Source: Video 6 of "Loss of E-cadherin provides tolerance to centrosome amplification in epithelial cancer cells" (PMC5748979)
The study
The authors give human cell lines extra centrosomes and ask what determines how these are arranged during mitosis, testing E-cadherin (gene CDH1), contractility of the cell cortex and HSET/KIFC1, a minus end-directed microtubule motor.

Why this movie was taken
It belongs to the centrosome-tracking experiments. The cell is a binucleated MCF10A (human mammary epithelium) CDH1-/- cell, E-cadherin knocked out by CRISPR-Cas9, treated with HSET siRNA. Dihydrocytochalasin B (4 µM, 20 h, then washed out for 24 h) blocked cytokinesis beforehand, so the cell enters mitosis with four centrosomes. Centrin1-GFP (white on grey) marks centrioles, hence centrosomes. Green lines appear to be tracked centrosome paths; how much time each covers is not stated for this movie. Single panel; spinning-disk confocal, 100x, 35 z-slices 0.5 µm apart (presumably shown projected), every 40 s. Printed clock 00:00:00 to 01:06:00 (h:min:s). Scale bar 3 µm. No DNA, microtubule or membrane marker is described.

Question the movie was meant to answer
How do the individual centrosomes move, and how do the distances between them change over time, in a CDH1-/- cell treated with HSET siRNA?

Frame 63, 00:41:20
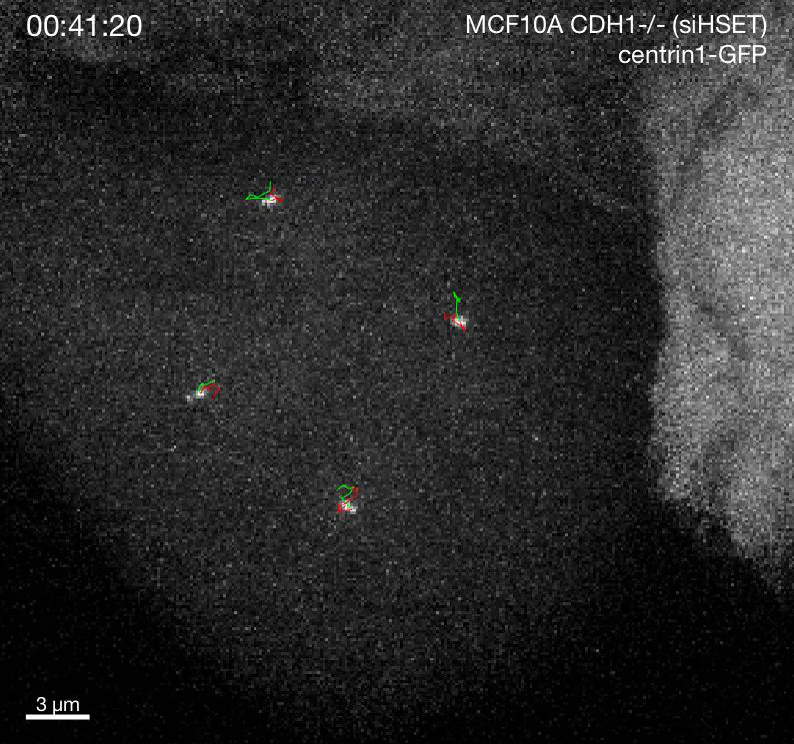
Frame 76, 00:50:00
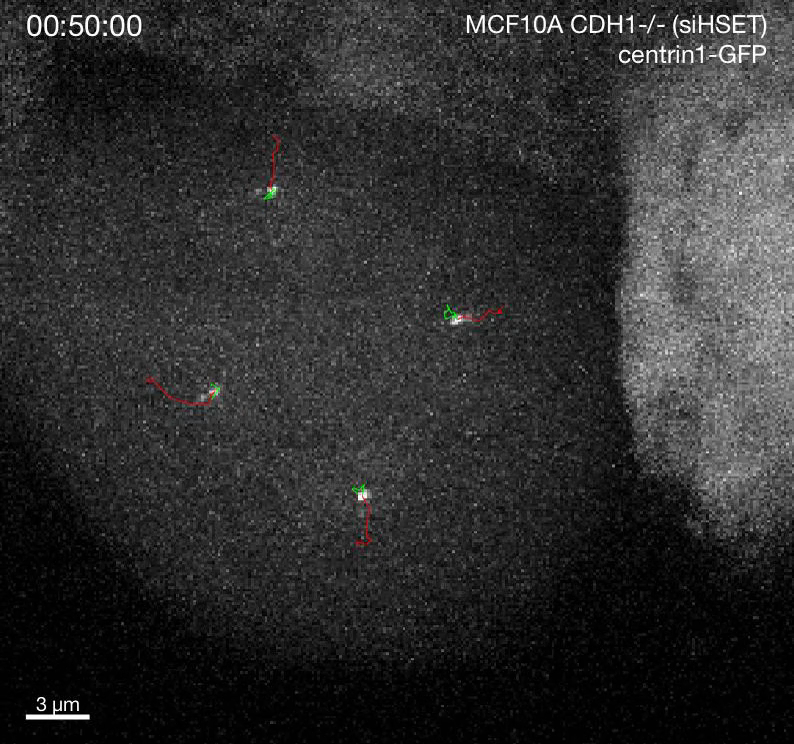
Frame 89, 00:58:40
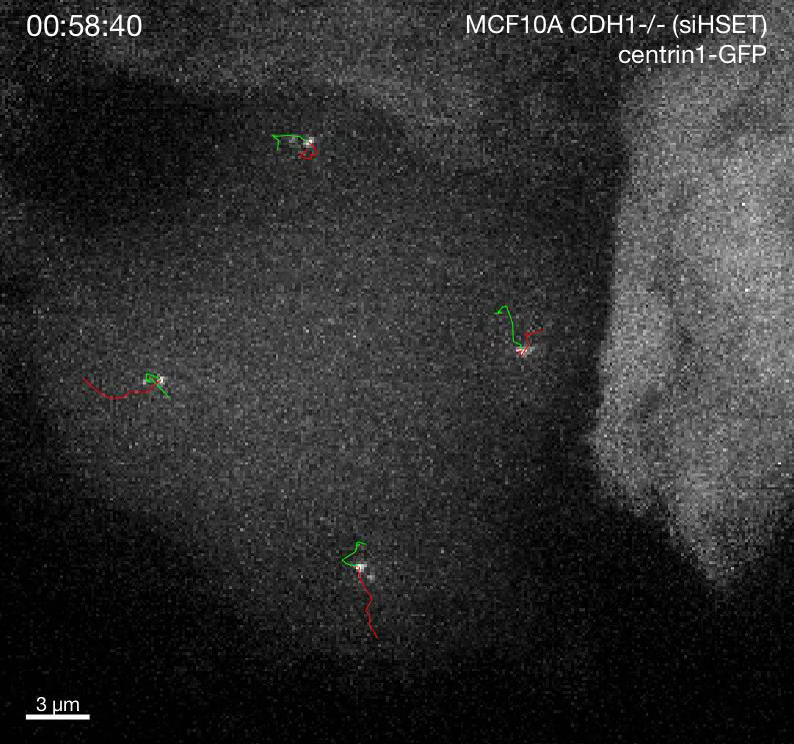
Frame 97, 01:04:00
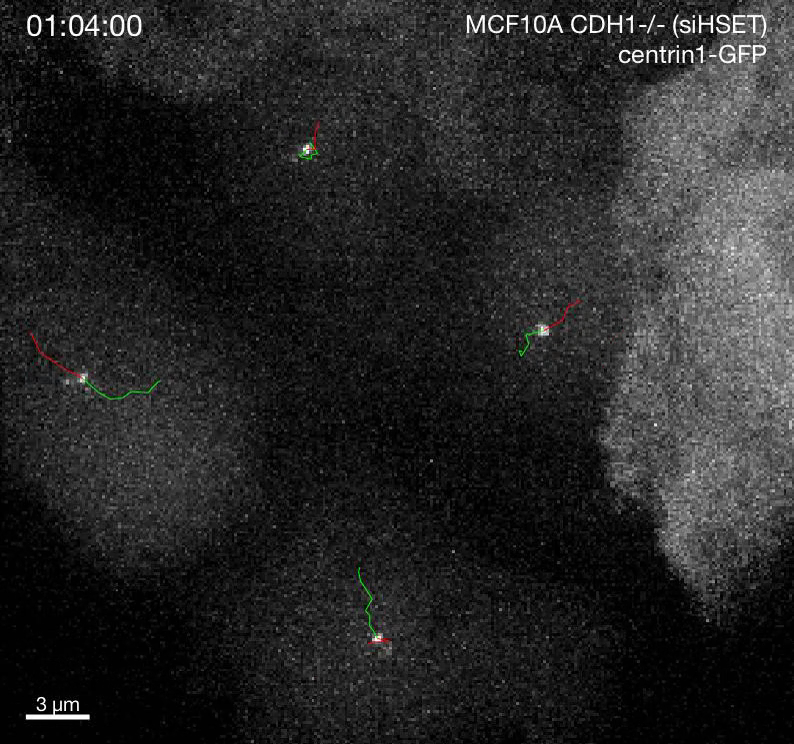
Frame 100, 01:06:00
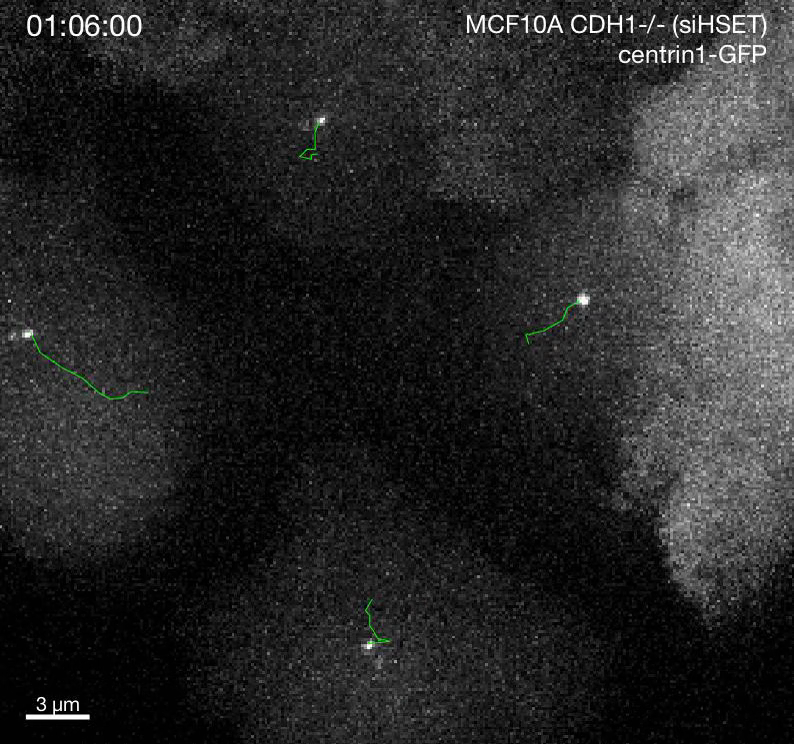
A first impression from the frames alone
The four-pole array turns as one body, by roughly 10°, while it expands. Seen: relative to their common centre, all four centrosomes shift in the same rotational sense between 50:00 and 58:40, by about 8-13° each (rough readings from the contact sheets). The notes recorded only that two centrosomes 'slide sideways' after 56 min. Part of the turn comes during the outward burst and part afterwards. By 01:04:00 the shared sense is lost as the lobes separate. Known from other work: human bipolar spindles can carry a chiral twist that depends on mitotic motors. Inference: a tetrapolar spindle seen face-on could reveal torque as in-plane rotation. Turning of the whole rounded cell, uneven cortical pulling, or tilt of the array in projection could give the same picture.

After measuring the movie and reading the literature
Four-pole spindle turns slightly during anaphase
In one cell dividing with four spindle poles, all four poles swing about 10 degrees clockwise as they move apart, but four-pole arrays also drift by similar amounts before anaphase, so a special anaphase twist is not shown.

The mechanism cannot be tested here: the movies are projections with no z positions, microtubules or cortex, and only three tetrapolar anaphases are available. What follows concerns movement only.

Seen: in this cell, four of four centrosomes move clockwise about their common centre from 50:00 to 58:40, by 7.8 to 14.3 degrees, while the array expands 1.39-fold. Six of six lines joining pairs of poles also turn clockwise, so the choice of centre does not create the effect, and jitter of the mean angle is only 1.8 degrees. Overlays confirm the tracks. The turn starts late: none by frame 80, when poles are already moving out. It is not strictly rigid, and the shared sense is lost as lobes separate. The first reader's observation was right.

Is it special to anaphase? By size, no. Pre-anaphase windows of the same length range from -4 to +17 degrees in this cell and 18% are as large; in Videos 2 and 5 about half are as large. By direction, the evidence is less tidy and partly against my reading. In Videos 5 and 6 no pre-anaphase window turned clockwise as far as the anaphase turn, so the drift reverses. In Video 2 a clockwise drift merely continues. This cell did make a 10-degree clockwise swing in metaphase, from frame 60 to 64, over a shorter span.

All three tetrapolar cells turn clockwise in anaphase: -10.2, -8.8 and -7.1 degrees. Three agreeing senses arise by chance one time in four, and the Video 5 value fits a rigid turn poorly. The one bipolar anaphase, Video 1, turns only a few degrees after drifting about 15 in metaphase. Videos 3 and 4 show no anaphase. Video 2 has no HSET siRNA in its caption, so HSET loss is not required. Its chromatin turns with the poles, suggesting the mitotic figure moves together, though that measurement used the poles as guides.

The likeliest account is spindle reorientation continuing into anaphase, perhaps with uneven pulling as poles near the cortex; that cause is inferred. Chiral torque, whole-cell rotation and projection tilt remain possible. An outline test returned no rotation but a smooth edge is a poor landmark.

The paper measures pair distances and static angles, which cannot see common rotation, and reports none. The nearest paper opened, PMC9235856, describes twist of bundles about the axis of bipolar spindles, a different geometry. What is left as new is a small in-plane turn in three cells. The authors' other 3D tracks could show whether its clockwise sense is real.

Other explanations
1. Chiral torque acting in anaphase, about 12%. For: 3 of 3 tetrapolar cells clockwise; 2 of 3 reverse their earlier trend. Against: size within metaphase swings in 3 of 3; onset lags the burst in Video 6; Video 2 shows no change of drift; known spindle twist winds bundles about the pole-to-pole axis and does not by itself predict rotation about the axis perpendicular to the plane of four poles; image handedness unknown.
2. Whole-cell rotation, about 10%. The lower-left outline gives 0 deg between frames 76 and 89, but 0 to -2 deg over shorter steps, and a smooth round edge is a weak landmark without a positive control. Not excluded.
3. Tilt of a 3D array in projection, about 6%. Six of six axes agreeing in sense argues against tilt alone; no z data.
4. Tracking or display artefact, about 2%. Overlays fit and the turn exceeds jitter several fold.

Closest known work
Nearest opened: PMC9235856 (keyword passages). Same: rotational forces in human spindles, peaking near anaphase onset, dependent on motors. Different: bipolar spindles, static twist of bundles about the pole-to-pole axis. Left as new: in-plane net turning of a tetrapolar array, measured here in three cells.
PMC12387757 (opened, keyword passages): nuclei and cytoplasm of single Caco-2 cells rotate clockwise at about 50 deg/h by actomyosin. Same sense and similar rate (about 7 deg in 8.7 min); different: interphase, another line.
PMC6120957 (abstract only): left-handed helical bundles, lost without kinesin-5 activity; bipolar.
PMC6959978 (abstract only): division axis corrected in telophase in mouse epidermis; different geometry.
PMC2719800 (abstract only): multipolar poles coalesce; no array rotation in the abstract.
Ten searches returned no measurement of net rotation of a tetrapolar array in anaphase; this covers only titles and abstracts of open papers.

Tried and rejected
First Video 5 tracking lost poles and is discarded. The second lost two right-hand poles from frame 82; forward and backward tracks were joined and frame 82 interpolated. Video 5 fits a rigid turn poorly: -3.1 to -13.6 deg per pole, residual 28 px, and depends on onset (frame 81 chosen; the array is already 5 deg counterclockwise of that at frames 77-79).
HSET dependence rejected: Video 2 has no HSET siRNA in its caption and turns similarly.
Late sliding of poles off their chromatin (Video 2 after about frame 78) is later and unequal, so it does not explain frames 76-89 here.
Outline test of cell rotation judged too weak.
Not run: a null over varied window lengths and onset frames.

